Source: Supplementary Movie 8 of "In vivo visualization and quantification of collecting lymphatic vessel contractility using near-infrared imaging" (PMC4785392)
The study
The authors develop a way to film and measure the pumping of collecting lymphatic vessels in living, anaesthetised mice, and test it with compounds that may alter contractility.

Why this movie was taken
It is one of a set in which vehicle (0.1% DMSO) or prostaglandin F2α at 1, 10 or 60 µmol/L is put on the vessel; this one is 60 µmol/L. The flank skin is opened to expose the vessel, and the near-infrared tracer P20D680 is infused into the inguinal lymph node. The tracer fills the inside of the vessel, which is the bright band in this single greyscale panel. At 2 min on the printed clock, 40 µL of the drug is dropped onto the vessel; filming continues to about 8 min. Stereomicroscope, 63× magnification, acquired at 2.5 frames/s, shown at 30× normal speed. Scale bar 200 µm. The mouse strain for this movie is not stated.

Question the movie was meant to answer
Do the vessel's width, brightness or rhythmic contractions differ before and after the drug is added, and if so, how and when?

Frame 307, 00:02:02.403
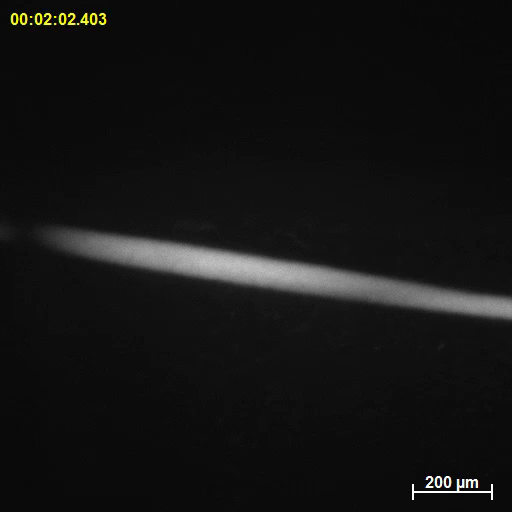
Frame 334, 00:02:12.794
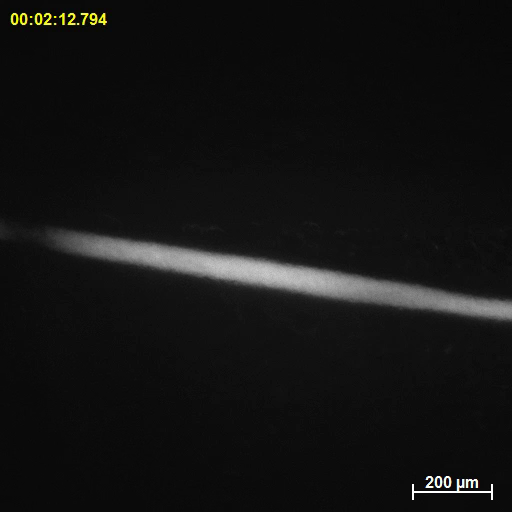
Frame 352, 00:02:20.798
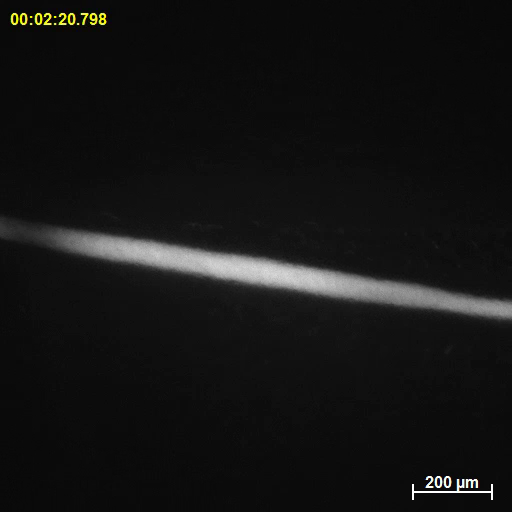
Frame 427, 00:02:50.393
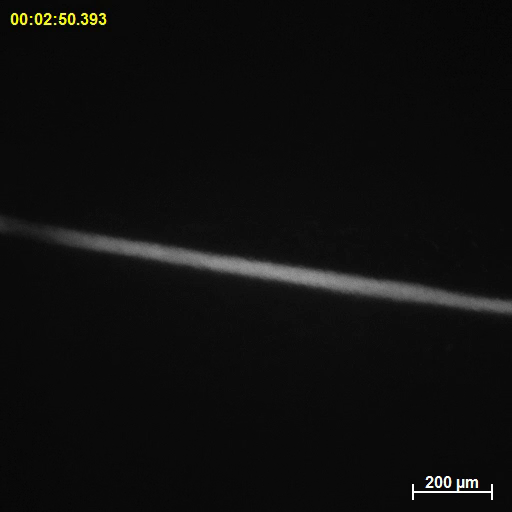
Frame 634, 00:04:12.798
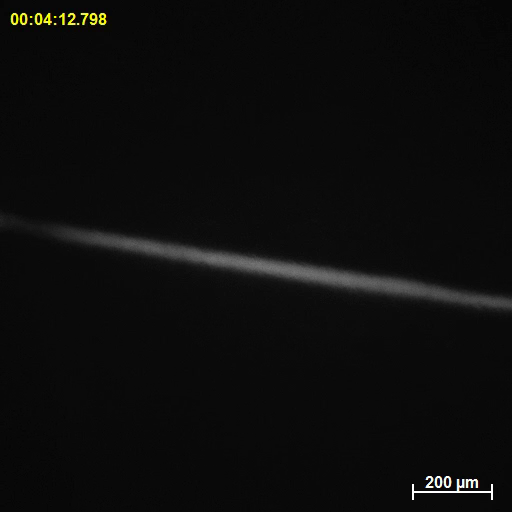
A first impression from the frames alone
Rate and tone separate: the quickening lasts under a minute while the constriction never relaxes. Frames and notes: the first post-drop squeeze (near 2:08) comes on schedule, but the lumen then fails to reopen. Beats next run every 4-6 s. By about 3:00 the fast rhythm has ended and pulses return toward baseline spacing, while the mid-segment stays at about half its undrugged width to 7:58. Loss of relaxation therefore appears before or with the quickening and outlasts it. Inference: PGF2α may briefly depolarise the pacemaker while a separate, slower pathway such as Rho-kinase calcium sensitisation holds the wall. Alternatively, the fast beats start the clamp by summation and another process then holds it.

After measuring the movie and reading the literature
Drug's fast beating fades; vessel narrowing stays
After a strong dose of prostaglandin F2α, this one mouse lymph vessel beat about twice as fast for roughly 45 seconds and then slowed again, while its channel narrowed to about half width and did not reopen in the six minutes filmed after the drop.

Nothing in these movies tests the proposed mechanism. There is no inhibitor, calcium or voltage record and pressure is uncontrolled, so the two-pathway idea stays an inference. What can be checked is timing.

In the main vessel the timing is broadly as the first reader said. Before the drop it squeezes about every 11-12 s. The first squeeze after the drop comes on schedule, but a few seconds later the lumen has reopened only to 0.82 of baseline, outside the range of nine baseline beats. A run of beats every 5-6.5 s follows, visible along the whole segment. All nine detector settings give this short interval, though only six of nine separate it from baseline at p<0.05; the spectral period agrees. By about 2:50 the run is over. The lumen does not recover: it is near 0.54 of baseline at 3:20-4:00 and drifts to 0.45. Integral over squared width shows real narrowing more than fading. So 'held at half' understates a slow further narrowing.

This separates one thing cleanly in this vessel: the fast beats cannot be what keeps it narrow. Failure to reopen starts before them and outlasts them. The same early failure appears in 3 of 4 beating drug-treated vessels.

The other movies narrow the claim. The 10 µM vessel looks similar, but its few baseline beats make the burst only suggestive. In the 1 µM vessel the burst is firm, yet rate and width change and recover together. The wall-labelled 60 µM vessel constricts lastingly with no burst at all. The quiescent 60 µM vessel starts slow beating with mild narrowing. Burst plus lasting constriction is therefore clear in one vessel, suggestive in a second, and not a rule at 60 µM. Across the paper's 15 vessels at that dose mean frequency is still 176% of baseline at 3-6 min, which argues against a general return of rate by 3 min.

Several causes fit: a separate Rho-kinase hold, slowing because an emptied vessel is less stretched, or fading of drug or receptor response. Cold drug and earlier exposures of the same vessel are also possible influences. I earlier proposed that rate follows the speed of narrowing; this depends on the signal used and is withdrawn.

The paper plots the trace in Figure 4d, but its statistics begin at 3 min and its text does not describe the burst ending. A brief high-rate phase giving way to held constriction is already described in human thoracic duct with another compound. This is a partly published, single-vessel instance of a known kind.

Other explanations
(1) Two pathways, brief pacemaker depolarisation plus Rho-kinase hold: compatible, untested, about 25%. Rho-kinase sets rat lymphatic tone without changing basal calcium, but H1152 also lowered rate.
(2) Unloading: lymphatic rate rises steeply with pressure, so an emptied vessel could slow under one sustained signal; about 35%. Pressure unknown. Against sufficiency: at 1 µM rate falls while the lumen re-widens.
(3) Desensitisation, or dilution of the 40 µL drop: about 25%. Explains recovery at 1 µM; at higher doses needs tone less sensitive than rate.
(4) Incomplete filling between fast beats: contradicted as the hold at 60 µM; fits the passing narrowing at 1 µM.
(5) Preparation: drugs were kept on ice, and one vessel received vehicle and then rising doses at new regions after PBS flushing, so cold or prior exposure could contribute. The vehicle movie shows no quickening or constriction, but is matched to the 1 µM vessel, not this one. About 10%.
(6) Rate tracking the speed of narrowing: tested; does not hold up (see rejected).

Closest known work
PMC4785392 (opened): same movie, trace plotted; both effects reported, different durations not discussed.
PMC9387113 (opened at matching passages), nearest outside result: human thoracic duct given 100 µM ZD7288 shows 'a short duration of high CF', then declines to a tonic constriction held about 20 min. Same sequence; differs in agent, species, isometric set-up, slower onset (about 4 min) and dwindling phasic beats.
PMC3978029 (opened at matching passages): Rho-kinase and tone in rat lymphatics, no PGF2α, no burst time course.
PMC12632312 (opened at matching passages): pressure-dependent rate in mouse lymphatics; supports unloading.
PMC8719688 (opened at matching passages): PGF2α analogues and nasal lymph outflow, no beat timing.
LEFT AS NEW: only the written description of PGF2α timing in a living mouse vessel. Older bovine and human PGF2α work cited by the source was not found in my searches and may already show it.

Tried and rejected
Rate follows speed of narrowing (in my first draft): withdrawn. In the main movie rho is 0.43-0.68 by brightness but 0.06-0.17 by width; at 1 µM only 0.11-0.26.
Rate still above baseline late in the main movie: withdrawn; width detectors mostly say yes, brightness detectors no.
Tone always first: rejected; at 1 µM the first reopening is normal while beats quicken.
Dimming alone: rejected, width falls too.
Drop motion as the fast beats: rejected, they are segment-wide in width and brightness.
Against my vehicle control: the loosest brightness settings split vehicle beats into 7.6-8.0 s pulses at 165-200 s (p=0.016-0.018); the three width settings and width spectrum (13.0-15.0 s after the drop) do not.
10 µM detection is threshold-dependent: a check missed shallow beats and a check baseline medians run from 9.6 to 25.6 s.

